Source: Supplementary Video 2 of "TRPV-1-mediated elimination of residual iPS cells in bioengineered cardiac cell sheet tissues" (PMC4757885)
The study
The authors compare how undifferentiated human induced pluripotent stem (iPS) cells and heart cells made from them respond to culture at 37 °C or 42 °C, and to chemicals that activate the heat-sensitive ion channel TRPV-1. The wider aim is safer engineered heart tissue.

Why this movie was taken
It belongs to a set of four movies of iPS cell-derived cardiomyocytes cultured at 37 °C or 42 °C for 1 or 2 days. This one is the 37 °C (ordinary temperature) condition after 2 days. It is a single panel of living cells in a culture dish, in transmitted light (it looks like phase contrast), with no fluorescent marker, so brightness does not report any molecule. Original magnification ×10; no scale bar or clock is visible in the frames supplied, and the frame interval is not stated. Whether these cells were drug-purified cardiomyocytes or also include other cell types is not stated for this movie.

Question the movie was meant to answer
What is the state of the cardiomyocytes after 2 days at 37 °C, and do they show any movement; if so, where and with what timing?

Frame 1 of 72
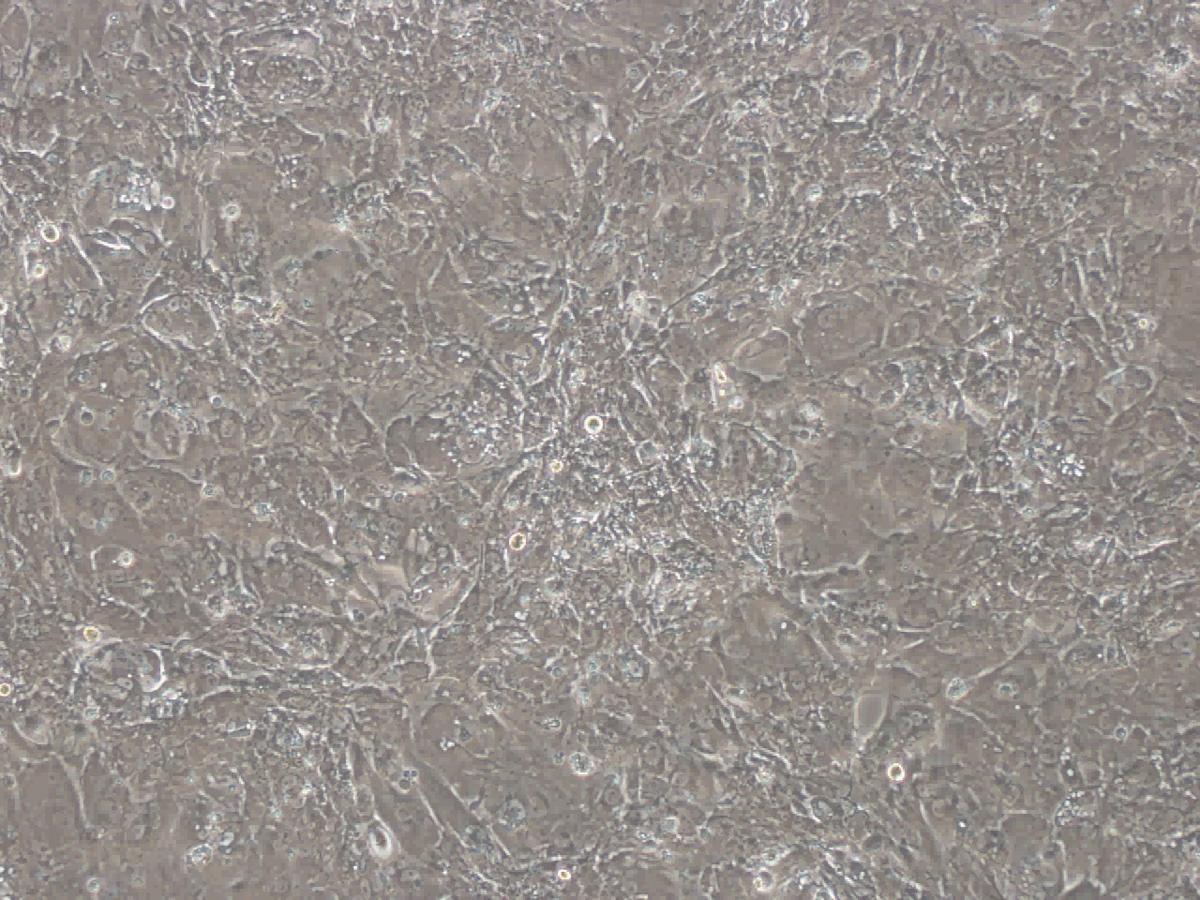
The culture is a nearly confluent sheet of human iPS cell-derived heart cells, attached and well spread after two days at 37 °C. Granular, elongated cells crowd together with phase-bright borders, and between them lie broad, thin, smooth cells with visible outlines; the latter may be flattened cardiomyocytes or non-muscle cells, which morphology alone cannot settle. A few rounded, refractile cells sit on the layer, probably dead or loosely attached, but the sheet shows no widespread rounding or detachment, so most cells appear to have survived.

In iPS-derived cardiomyocytes generally, immature pacemaking currents fire action potentials without a nerve. Calcium enters through L-type channels, triggers further release from the sarcoplasmic reticulum, and lets myosin pull on actin in the sarcomeres; reuptake of calcium then relaxes the cell. Gap junctions pass the depolarisation to neighbours, so a connected sheet can beat together, while passive cells are tugged along.

This panel is the ordinary-temperature reference for asking whether heat at 42 °C harms these cells or their contraction. A single frame cannot show beating. The test is whether cells shorten and return repeatedly, and whether distant regions do so together, which would suggest electrical coupling, or separately.

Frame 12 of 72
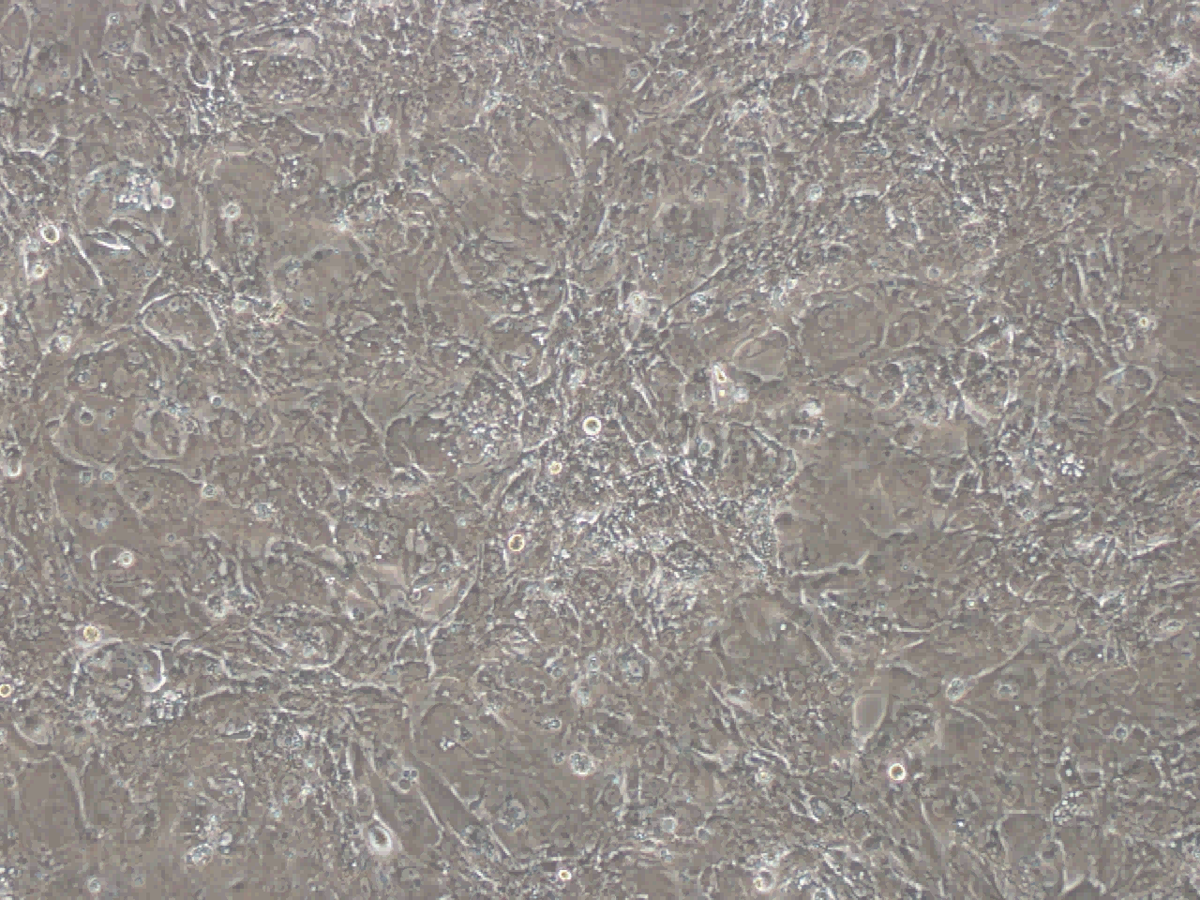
The heart cells contract at the end of this interval, after a long rest. Until frame 11 granular cells everywhere hold still; by frame 12 they have shortened abruptly. In the central patch, opposite sides draw toward each other, the margin beside the large flat cell pulls furthest inward, and the bright rounded cells riding on the patch are carried away from the smooth oval cell. A small ringed cell at that margin comes into view, probably as its neighbours thicken or tilt.

Granular areas far from the patch also move within this same frame, each in its own direction, which dish drift or refocusing cannot do. Rest followed by a sudden stroke fits an action potential that raises calcium and lets myosin pull on actin. Separate areas starting together suggests electrical coupling through gap junctions, although one stroke cannot yet show it. The oval and large flat cells barely move, so they are passive or firmly anchored.

A rounded cell beside the oval cell had already crept along during the rest, so it is probably loose and not pulled by the patch.

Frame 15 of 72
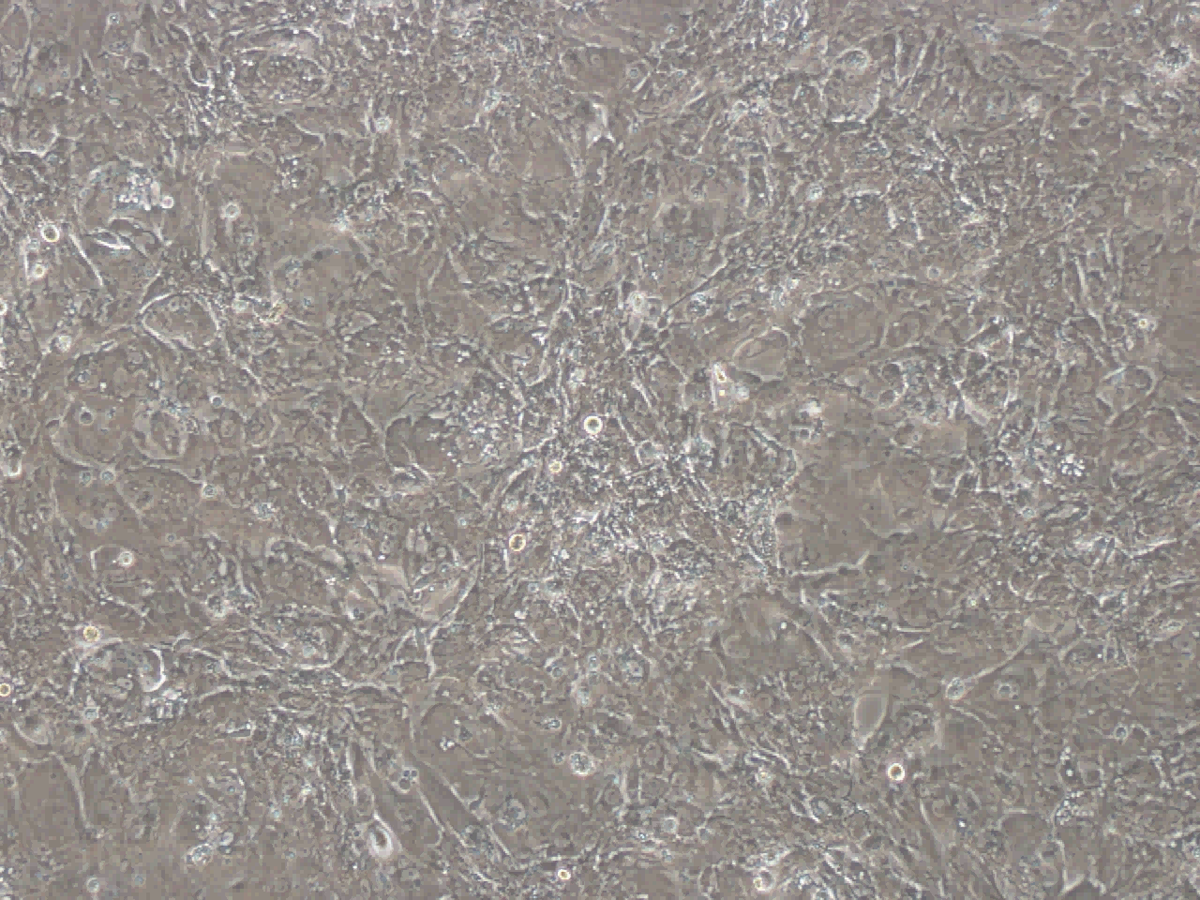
The heart cells reach full shortening, hold it briefly and then relax. The central patch is most contracted at frames 13 and 14: its bright rounded cells sit about an eighth of their own diameter from where they rested, and the margin beside the large flat cell has been drawn in about a fifth. By frame 15 the patch has undone most of that movement, with its rounded cells coming back toward the smooth oval cell.

The brief plateau is what cardiomyocytes show while cytosolic calcium stays high and cross-bridges keep cycling. The return follows as calcium is pumped back into the sarcoplasmic reticulum and expelled by the sodium-calcium exchanger, so that stretched neighbours and matrix can restore the cells' length.

Granular areas and rounded cells far from the patch peak and return over the same frames, some moving in the opposite direction to the patch. Around half of the field moves measurably at the peak. That shared timing supports electrical coupling across the sheet, while the still bodies of the oval and flat cells mark places that do not contract.

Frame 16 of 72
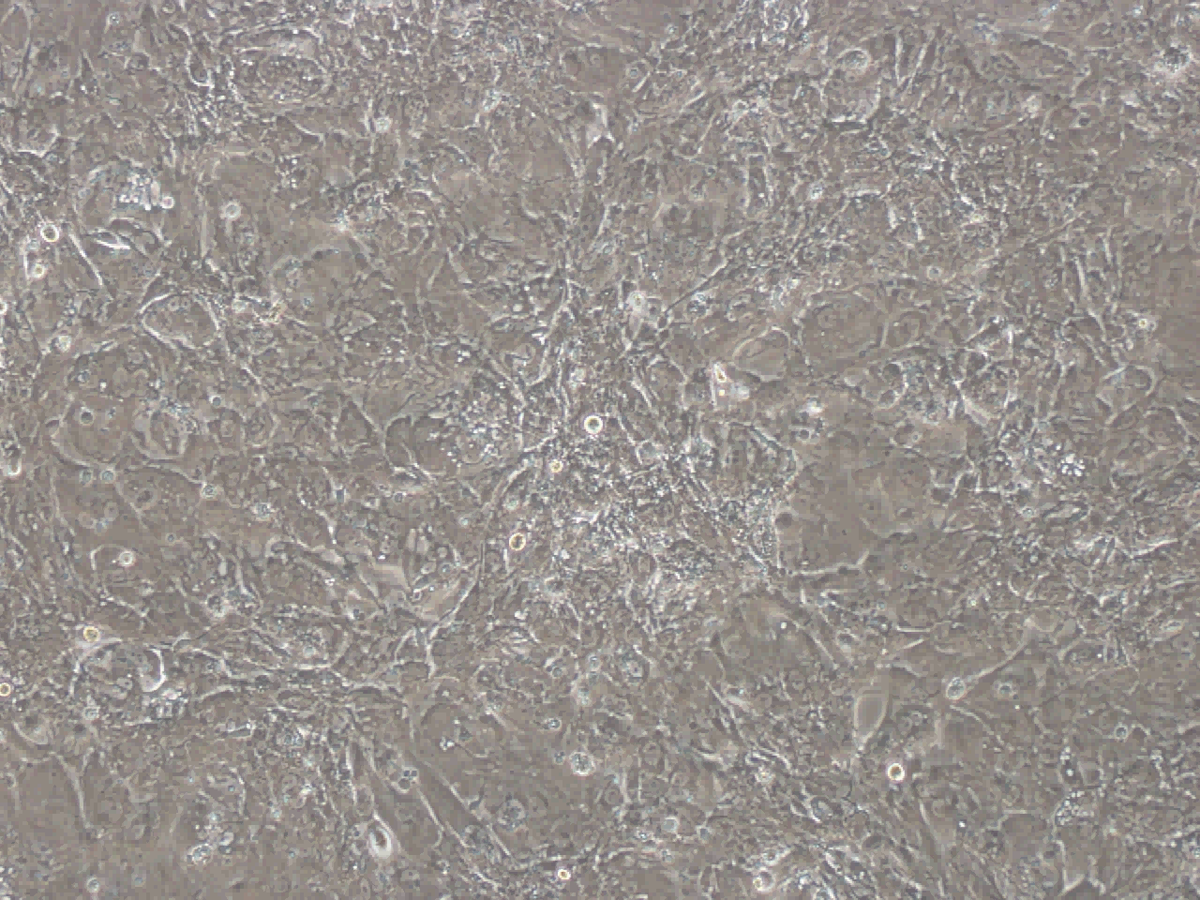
The heart cells complete their relaxation in this step. The granules and bright rounded cells of the central patch regain the arrangement they had before the stroke, the small ringed cell at the patch margin disappears into the texture again, and granular areas far away finish their return at the same time. A full excursion out and back has now been seen in about five frames, so this is a beat and not crawling or drift.

Relaxed cells return to the same place because the neighbours and matrix they stretched act as springs once calcium has fallen and myosin lets go of actin. The sheet-wide sharpening at this frame, in smooth and granular cells alike, is a video redraw that coincides with the end of relaxation; it moves nothing and should not be read as contraction.

Inside the large flat cell a rounded outline, probably its nucleus, is clearer, as expected of a thin, well-spread cell. The sheet is still attached everywhere.

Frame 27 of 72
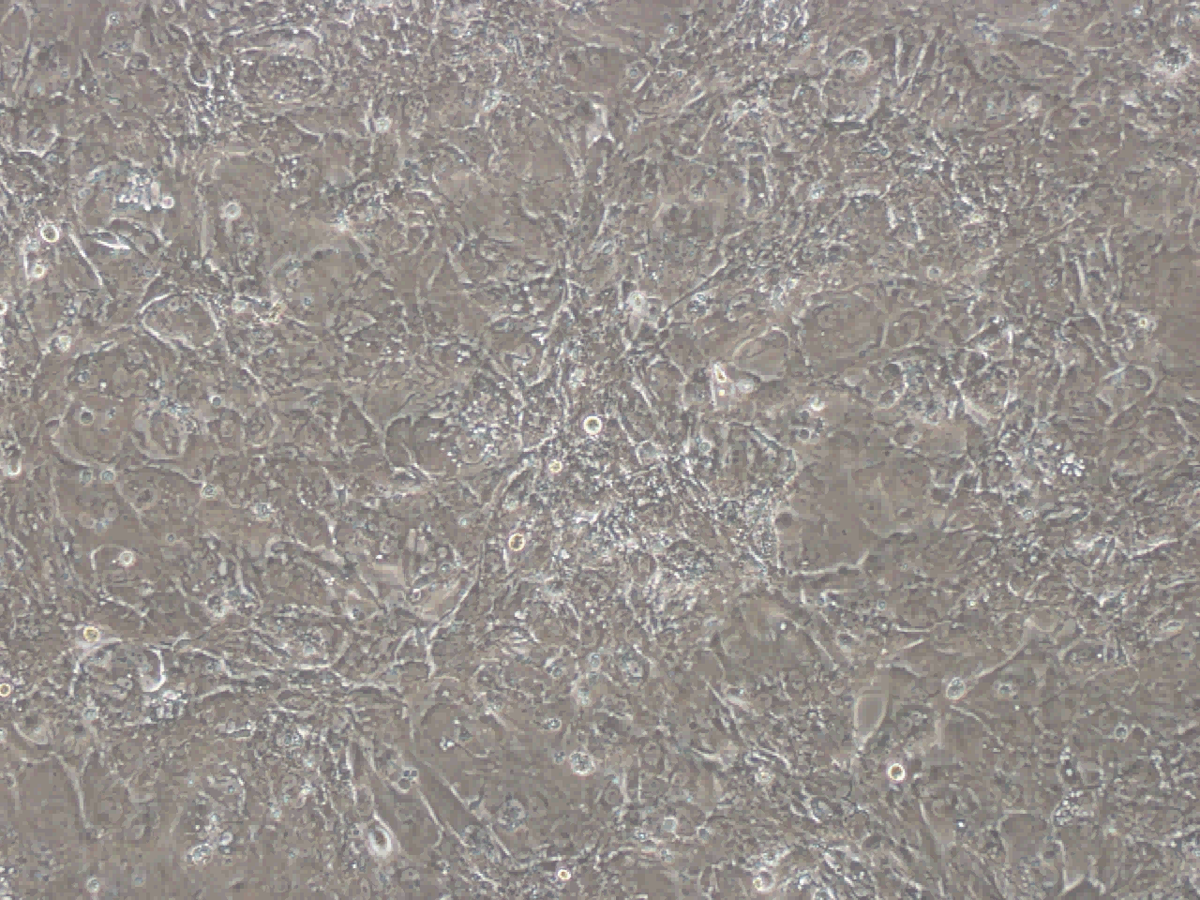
The heart cells rest for about ten frames and then begin a second beat. Granular cells of the central patch and of all distant areas hold their relaxed positions until frame 26. By frame 27 they have gone roughly a third of the way into the same stroke as before, the patch's bright rounded cells again moving away from the smooth oval cell. Distant areas start in this same frame, as they did in the first beat.

During such a rest calcium pumps keep cytosolic calcium low while, in iPS-derived cardiomyocytes, pacemaker current and sodium-calcium exchange help bring the membrane back to threshold (PMC6042741). The second stroke begins about fifteen frames after the first.

The rounded cells beside the oval cell and beside the large flat cell creep steadily in one common direction all through the rest, when the muscle is still. They are probably loose cells or fragments moving over the sheet, so their movement is not a sign of contraction. The bodies of the oval and flat cells stay put.

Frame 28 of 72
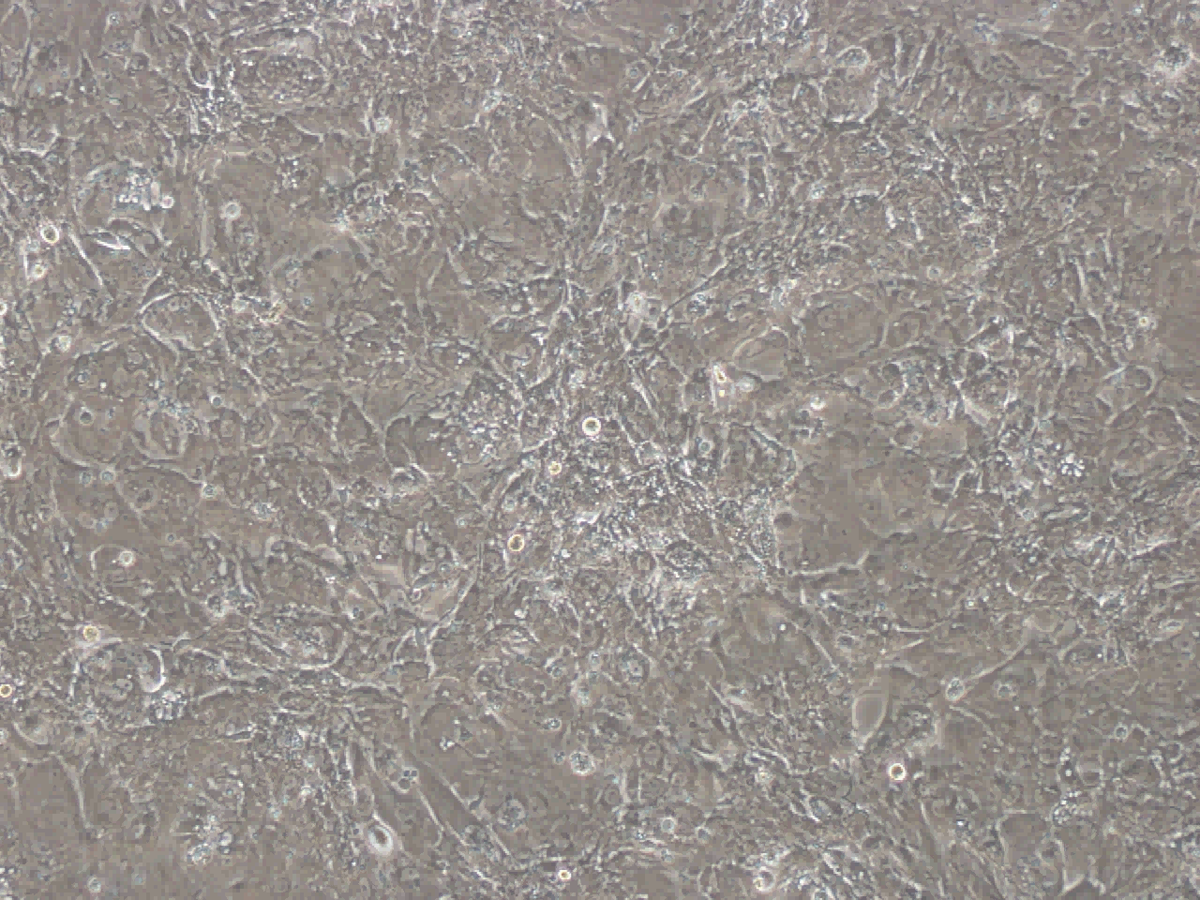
The heart cells complete the contraction that began one frame ago; this is the main stroke of the second beat. The bright rounded cells on the central patch are carried well away from the smooth oval cell, the patch margin beside the large flat cell is drawn strongly inward, and the small ringed cell reappears at that margin, all as in the first beat. The patch shortens toward its own interior, with opposite sides approaching each other.

Granular areas all over the sheet make their full stroke in this same step, including the cells below the crescent-edged cell, the spindle-shaped cell and distant rounded cells. They move in different directions, as they should when each local group shortens toward its own centre. A change of focus or a shift of the dish would not do this. The pattern of displacement is almost identical to that of the first beat, so the same cells contract again with about the same strength.

The large flat and oval cells barely move, apart from a slight tug on the flat cell's edge beside the patch.

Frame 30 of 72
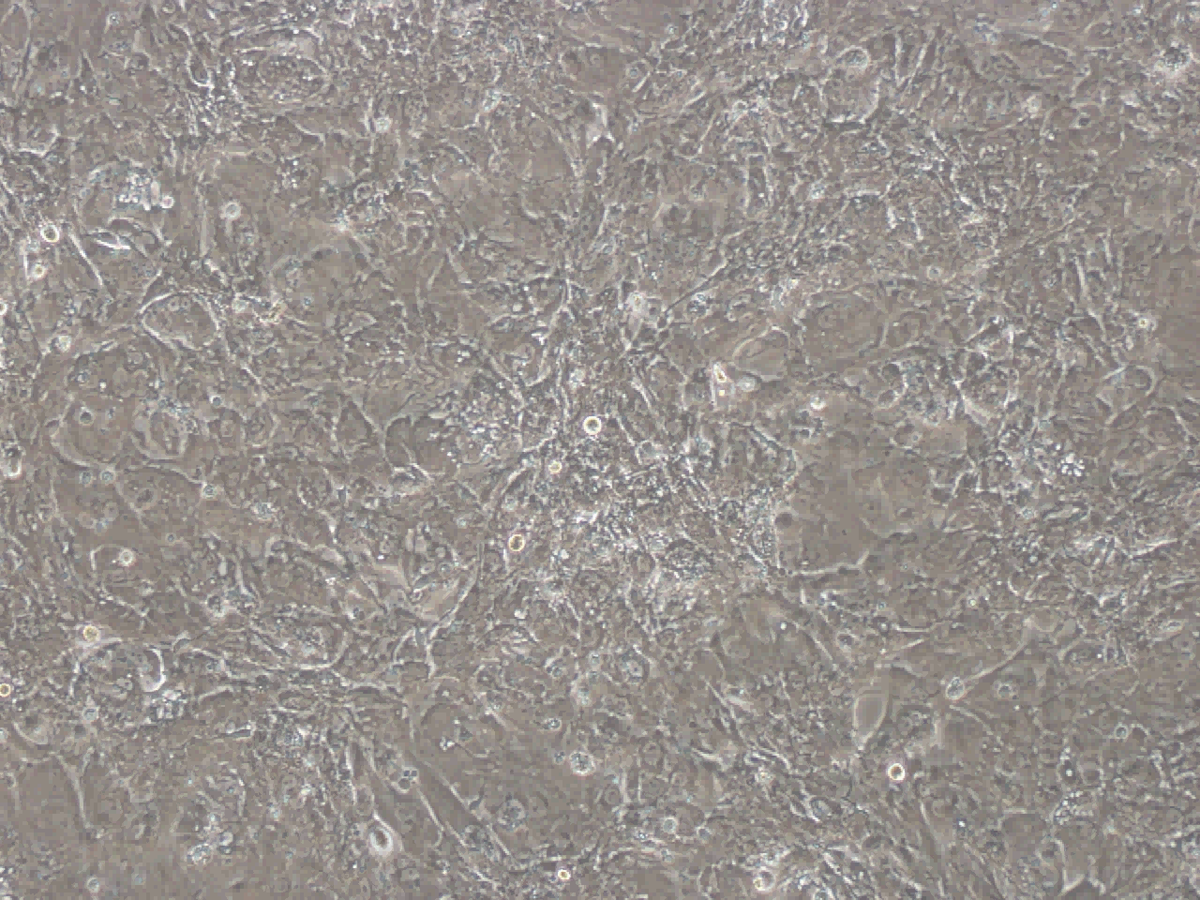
The heart cells hold their contraction for one frame and then relax. At frame 29 the central patch is still fully shortened. By frame 30 it has gone more than half of the way back: the bright rounded cells return toward the smooth oval cell, the inward-drawn margin beside the large flat cell springs out again, and the small ringed cell there loses its outline as it did in the first relaxation.

Distant granular areas relax in the same step, so the recovery as well as the stroke is shared across the sheet. This is expected if one wave of excitation reaches all the cells within a fraction of a frame: their calcium transients then begin and decay together. The bright rounded cell on the patch and the one beyond the spindle-shaped cell move in opposite directions because each is carried by its own local group, which again excludes dish drift.

The cell beside the oval cell looks rounder and clearer, but it keeps creeping one way and does not return with the beat.

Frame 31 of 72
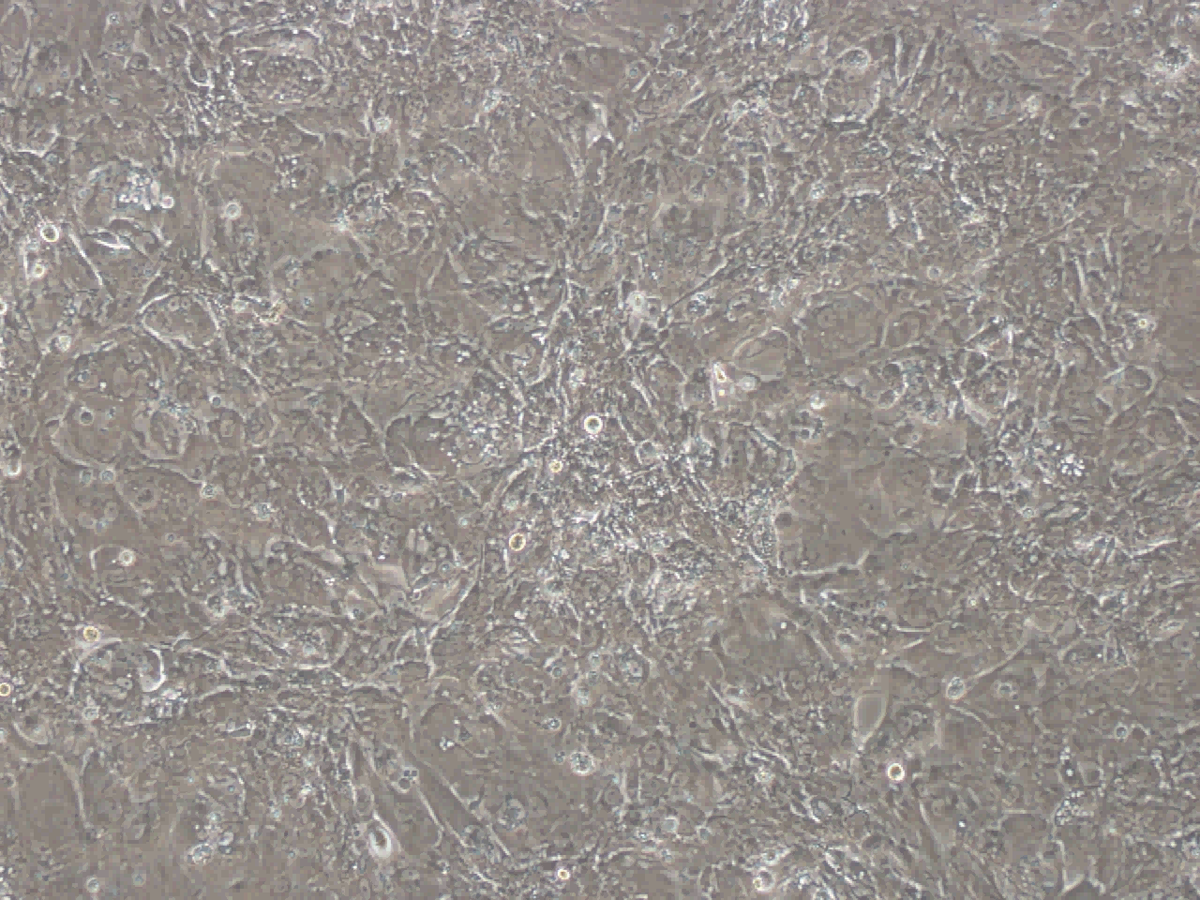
The heart cells finish relaxing from their second beat. The central patch is back in its resting arrangement, its bright rounded cells having returned to their starting places beside the same granules. Distant granular areas, including those around and below the cell with the crescent-shaped edge, come to rest in the same step. The small ringed cell at the patch margin stays hidden in the texture, as it does whenever the patch is relaxed.

This second complete return matches the first: about three frames near full shortening, then recovery over one or two more. Calcium reuptake and cross-bridge release, with recoil of the stretched surroundings, would account for it. Fine texture is also redrawn by the video in this frame, but the returning positions do not depend on that, because most of the recoil had already happened one frame earlier.

The sheet remains spread and attached, and the smooth polygonal, oval and large flat cells keep their outlines. Shared timing in separate regions through two beats makes coupled beating probable.

